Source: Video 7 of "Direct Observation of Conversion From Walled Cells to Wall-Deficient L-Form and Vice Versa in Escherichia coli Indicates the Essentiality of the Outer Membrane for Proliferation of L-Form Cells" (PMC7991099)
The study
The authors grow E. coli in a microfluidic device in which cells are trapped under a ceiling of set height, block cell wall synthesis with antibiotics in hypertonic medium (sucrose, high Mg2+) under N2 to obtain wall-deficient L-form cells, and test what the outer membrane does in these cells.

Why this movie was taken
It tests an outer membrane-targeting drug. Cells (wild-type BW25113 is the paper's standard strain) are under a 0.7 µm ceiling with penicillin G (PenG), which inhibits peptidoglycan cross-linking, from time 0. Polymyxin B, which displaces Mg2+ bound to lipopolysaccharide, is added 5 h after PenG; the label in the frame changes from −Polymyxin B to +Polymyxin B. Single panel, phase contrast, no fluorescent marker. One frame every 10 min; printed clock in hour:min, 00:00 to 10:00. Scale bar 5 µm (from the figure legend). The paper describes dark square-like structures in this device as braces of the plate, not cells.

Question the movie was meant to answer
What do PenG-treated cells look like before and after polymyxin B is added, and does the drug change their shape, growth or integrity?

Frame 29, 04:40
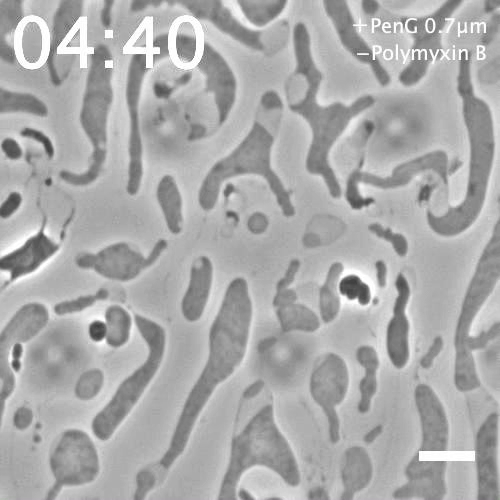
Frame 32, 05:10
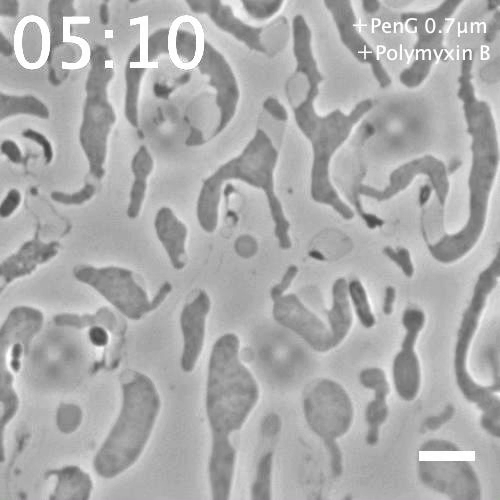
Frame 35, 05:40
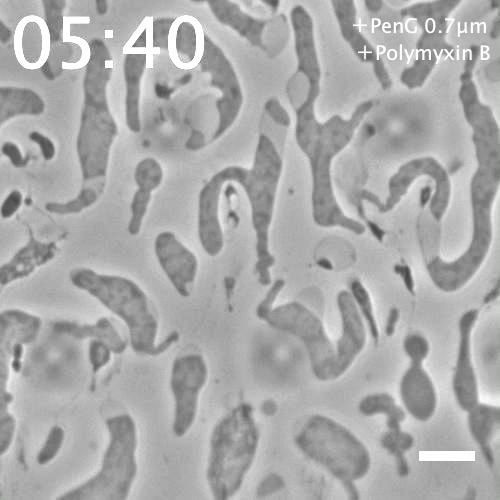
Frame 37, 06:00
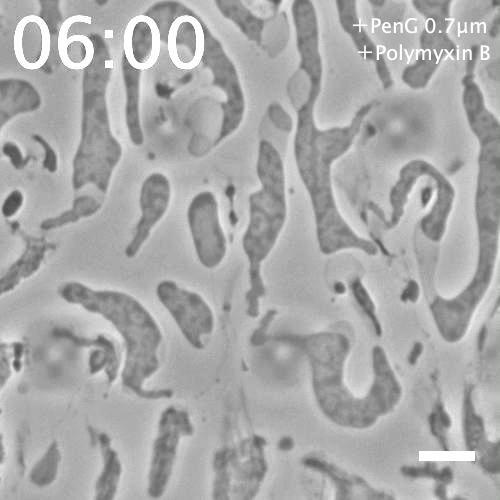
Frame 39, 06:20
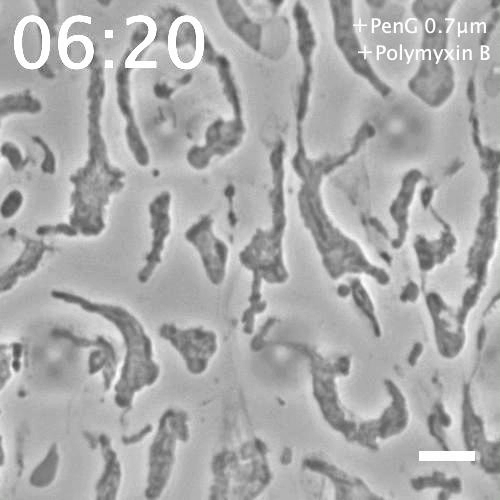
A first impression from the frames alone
Two parts of one branched cell collapse at different times, on opposite sides of a pale pocket. Seen: from about 05:00 to 06:00 a pale pocket lies between the upper arm and the main body. At 06:10 the arm is thin, dark and rough while the body is smooth and full; the body shrinks only by 06:20. Inference: a leak in one continuous inner membrane should affect all the cytoplasm, so independent fates are functional evidence that the pocket had already sealed two inner-membrane compartments. The upper part failed before the lower part, opposite to the general upward sweep, so position alone does not explain it. A narrow arm may simply look collapsed earlier because it has little volume.

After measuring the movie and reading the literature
Arm withers first, but was not visibly sealed off
After polymyxin B, the narrow arm of one wall-less E. coli cell shrivels about one frame (10 min) before its wide body, but the pale pocket beside it left a visible bridge of cytoplasm, so the delay is not evidence that the cell was already in two compartments.

The needed tests that could not be run come first. Whether two parts of a cell share one cytoplasm needs a fluorophore or dye entry at seconds resolution; this is one phase-contrast movie at 10 min per frame, with no polymyxin B repeat. What can be tested is whether the pocket visibly separates arm from body, and whether staggered collapse needs such a pocket.

Penicillin-treated E. coli under a 0.7 µm ceiling become branched wall-less cells with pale pockets, which the paper identifies as periplasm. About an hour after polymyxin B they darken, shrink and wrinkle. The first reader saw one cell whose arm failed before its body across a pale pocket, and inferred sealed compartments.

The timing is real in that one cell. Between 06:00 and 06:10 the arm thins from 20 to 15 px and darkens from 138 to 121, while the body stays smooth with unchanged area; the body shrinks by 06:20. Static structures and sharpness are steady.

The geometry is wrong. The pocket is a bay on the left side. A dark strip 0.6-0.9 µm wide passes beside it in 10 of 10 frames. The brightest level on the path from the arm past the pocket is 132-138 in 5 of 5 frames, as dark as ordinary cytoplasm (142-148); the same test finds the gap in 9 of 9 measurements of three cells with full-width pockets (164-177). At 06:10 the thin zone runs past the pocket's level with no step there.

Is a pocket needed for the delay? Of four other cells with narrow and wide parts and no pocket between them, one collapses arm first and three change together. The one positive cell shows that a dividing pocket is not required, though it had just lost a side limb and its end pocket vanished, so it is not a clean control. The three negatives count against my earlier idea that narrow parts always go first, and I withdraw it. They leave a little room for the first reader's view.

What is shown: one visibly continuous cell whose parts shrank in sequence. What is not shown: why. Local damage spreading, shape, a new pinch or an invisible septum all remain, the last without positive support.

The source paper already reports wrinkling and lysis for this movie, and its figure skips 06:00-06:20; the supplement adds nothing on it. Peptide-induced shrinkage is timed in walled E. coli. What remains is a one-frame order in one cell, not evidence of compartments.

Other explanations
1) Pocket had sealed two inner-membrane compartments (first reader). For: arm and body differ for one frame; 3 of 4 cells without such a pocket do not stagger. Against: lateral pocket, visible bridge in 10 of 10 frames, no step at the pocket, and 1 cell without such a pocket staggers. About 8%.
2) Damage starts at the arm and spreads down one cell (a mechanism within the best explanation). For: the thread lengthens towards the body between frames 38 and 39. Untested; a pure shape effect looks the same at this frame rate.
3) Narrow parts simply show shrinkage first (also within the best explanation). For: target and neighbour. Against: 3 of 4 comparison cells change together.
4) Arm and body were pinched apart anew during frames 37-38. For: a neck of 4-5 px by frames 39-40. Against: the neck forms below the former pocket level and is seen only after the arm thinned. About 15%.
5) Drift, focus or display artefact. Static features and sharpness are steady. About 1%.

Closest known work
Nearest: PMC7991099 (source, opened): same movie, wrinkling and lysis after polymyxin B, pale periplasmic spaces. Left over: only a one-frame order of collapse in one cell.
PMC5509375 (opened, passages only): LL-37 on walled E. coli; shrinkage accompanies permeabilization of each membrane, and labelled peptide spreads from the septum over 5-10 min. Similar: time-resolved shrinkage under a cationic peptide. Differs: walled cells, other peptide, no arms or pockets.
PMC8418109 (opened, passages only): plasmolysis bays in walled E. coli after hyperosmotic shock. Differs: no L-form, no polymyxin B.
PMC12578643 (opened, passages only): polymyxin B disrupts the outer, then permeabilizes the inner membrane. Differs: walled cells; no order of collapse within a cell in the passages read.
PMC8386018 (abstract opening only): plasmolysis at the cell tip in envelope mutants.

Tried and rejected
The claim in my first draft that the lower-left cell thins at its narrow end first was wrong: measured, both parts shrink in 37-38 (arm 20.0 to 9.2 px, body 32.2 to 26.3, then no change). The draft's general rule that narrow parts go first is withdrawn (1 of 4). First bottleneck test mixed endpoint and body texture with the strip; re-run with snapped endpoints. Connected-component area was discarded because masks merged. Cells with full-width pockets do not settle the matter: right arch, both sides collapsed by frame 38; neighbour's end cap, lost in frame 38 as its arm collapsed; left foot, thin and dark in frame 38 with the body rough only in frame 39, possibly staggered, but the foot was thin beforehand and the pocket had vanished.

